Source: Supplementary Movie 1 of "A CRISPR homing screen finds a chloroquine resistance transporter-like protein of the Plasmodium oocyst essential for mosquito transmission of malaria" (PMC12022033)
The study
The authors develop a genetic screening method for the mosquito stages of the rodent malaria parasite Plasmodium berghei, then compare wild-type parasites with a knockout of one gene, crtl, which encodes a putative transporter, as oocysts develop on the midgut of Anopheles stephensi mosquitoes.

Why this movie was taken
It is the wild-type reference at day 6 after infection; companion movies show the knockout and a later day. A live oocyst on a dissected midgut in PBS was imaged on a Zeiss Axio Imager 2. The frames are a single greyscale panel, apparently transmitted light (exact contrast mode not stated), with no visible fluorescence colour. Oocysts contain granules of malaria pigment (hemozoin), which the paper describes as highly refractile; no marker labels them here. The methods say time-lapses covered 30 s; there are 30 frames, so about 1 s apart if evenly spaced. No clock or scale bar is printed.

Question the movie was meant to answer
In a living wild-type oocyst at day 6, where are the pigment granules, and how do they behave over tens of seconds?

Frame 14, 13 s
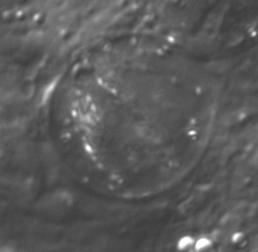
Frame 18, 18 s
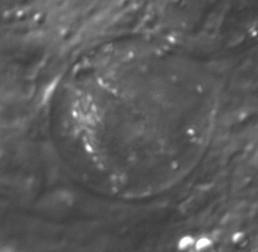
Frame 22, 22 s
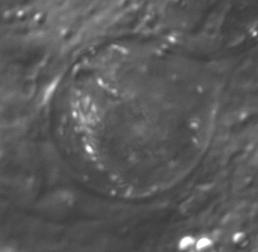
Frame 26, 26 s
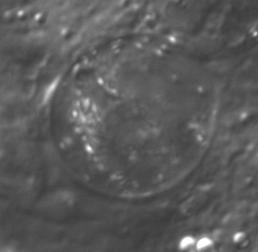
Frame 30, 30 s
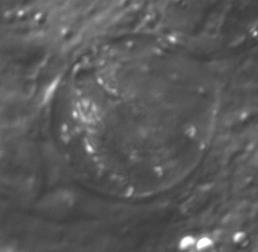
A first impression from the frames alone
A curved interface emerges and meets the short row, so cluster and row may occupy one wedge-shaped lobe. Seen: the smooth centre beside the cluster has no clear edge at the start. From about 20-21 s a fine arc appears along the cluster's inner side, and it is clear from 24 s to 30 s. The arc runs up toward the inner end of the short row, where a dark edge runs under the row, so the two lines seem to meet at an apex. Inference: cluster and row may be pigment held in one cytoplasmic lobe beside a large rounded body such as a vacuole, an organelle-rich region or a plasma-membrane infolding. That would explain why the row is straight and why the centre lacks sharp pigment. Established from other work: oocysts later subdivide their cytoplasm by membrane invagination, but day 6 may be too early and the frames do not identify the border. A slight focus change could reveal a structure that was already present.

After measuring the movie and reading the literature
Pigment wedge edge: mostly there from the start
A faint curved edge beside the pigment in one day-6 malaria oocyst is real and its bright-to-dark step is there from the first frame, although its fine bright rim becomes continuous only late; it may be pigment-bearing cytoplasm bordering a nucleus, in the V-shaped arrangement the paper already shows.

The decisive tests, a DNA or membrane stain and a z-stack of this oocyst, cannot be run from these files. What follows concerns one oocyst.

Fixed pigment in this live day-6 wild-type oocyst forms a cluster on the left flank and a short oblique row above it. The first reader saw a curved line appear between them at 20-21 s and proposed that both lie in one wedge-shaped lobe beside a rounded body.

The curve is real and, as one continuous bright rim, is clearest in frames 21-30. Its timing is less simple than stated. A step from brighter cytoplasm to a smooth dark zone is present in 30 of 30 frames in three sectors and 29 of 30 in the fourth, so some border existed from the start. The fine rim did change. On the cluster side it is missing in frames 1-9 and sharpens gradually from about frames 10-13. On the row side it is present in frames 1-4, lost in one local step at frame 5, and regained at frames 18-21. Only 9 of 22 frames outside the template pass the chance level there, which forced me to narrow an earlier claim that the pattern is always present. Drift and uneven changes in sharpness accompany this, so a small change of depth is a likely cause, but the abrupt local step also fits a small body moving. Genuine formation of a boundary is not excluded (about 10%).

What borders the pigment? The dark zone holds a paler round disc in 30 of 30 frames. I infer a nucleus or nuclear lobe with a nucleolus, at about 50%. The paper's day-6 drawing and one stained day-6 oocyst show pigment arms along nuclei, but its other day-6 wild-type panels show a clump or one line. A vacuole is less likely: at day 10 almost no wild-type oocysts are vacuolated, and no granules were seen moving in the zone. Membrane infolding is unlikely, since a live membrane reporter showed none at day 7.

A shared lobe is therefore possible but not shown. Two pigment arms meeting near an apex resemble the V in Fig. 4, and the text already says pigment is later forced into lines and crosses between growing islands. The day-8 wild type shows similar rows beside smooth domains by eye; 0 of 3 other movies show an arc appearing.

What remains new is small: an unstained border, of unknown identity, in one live oocyst. Hoechst with a z-stack would settle it: DNA inside the arc supports a nucleus, no DNA refutes it.

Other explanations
1. Organelle, ER or mitochondrial sheet or a small out-of-focus body at the edge (18%). For: row-side rim is two blobs in frames 1-4, drops in one step and returns. Against: the step persists in 30 of 30 frames in three sectors.
2. Large vacuole beside the pigment (12%). For: smooth zone, curved edge. Against: no granules seen moving in the zone; vacuolated wild-type oocysts are about 0% against 100% in the knockout at day 10 (Supplementary Fig. 7c; day 6 not counted).
3. A boundary that truly formed or moved into place during the movie (10%). For: cluster-side ridge rises steadily, rho up to 0.89; row-side rim regained at 18-21. Against: row-side rim already present in frames 1-4; step present throughout; tilt or drift is documented.
4. Focus, halo and compression only, no structure (6%). For: blocks, drift, bright neighbours. Against: change crosses blocks and many quantisation steps.
5. Plasma-membrane infolding (4%). Against: PMC5575152 reports all oocysts without invagination at day 7; wild-type cytoplasm fills the cyst at days 7-10.

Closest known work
PMC12022033 (source, opened in passages; figures viewed) is nearest: V/U pigment among nuclei at day 6 in a fixed stained oocyst. Left over as new: only an unstained, unidentified border in one live oocyst.
PMC5575152 (opened, passages): live plasma-membrane reporter; no infolding at day 7, infolding at days 9 and 11. Does not address pigment in the passages read.
PMC4643991 (opened, passages): lobed syncytial oocyst nucleus; cytoplasm fills the cyst at days 7 and 10.
PMC7652392 (opened, passages): day-10 wild-type cytoplasm fills the oocyst with many nuclear profiles.
PMC6284103 (abstract only): crystalloid in young oocysts; not tested as the zone's identity.

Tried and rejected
My first claim, that the whole arc pattern is in every frame, was narrowed after per-segment tests with same-shaped nulls: only the brightness step holds throughout. Row-only registration was jittery and replaced. Automatic edge position jumped between edges and is not used as evidence of motion or stillness. Late-minus-early subtraction was dominated by granule motion. Compression alone was rejected. The last lines of the a check script did not print; the test was redone in checks.

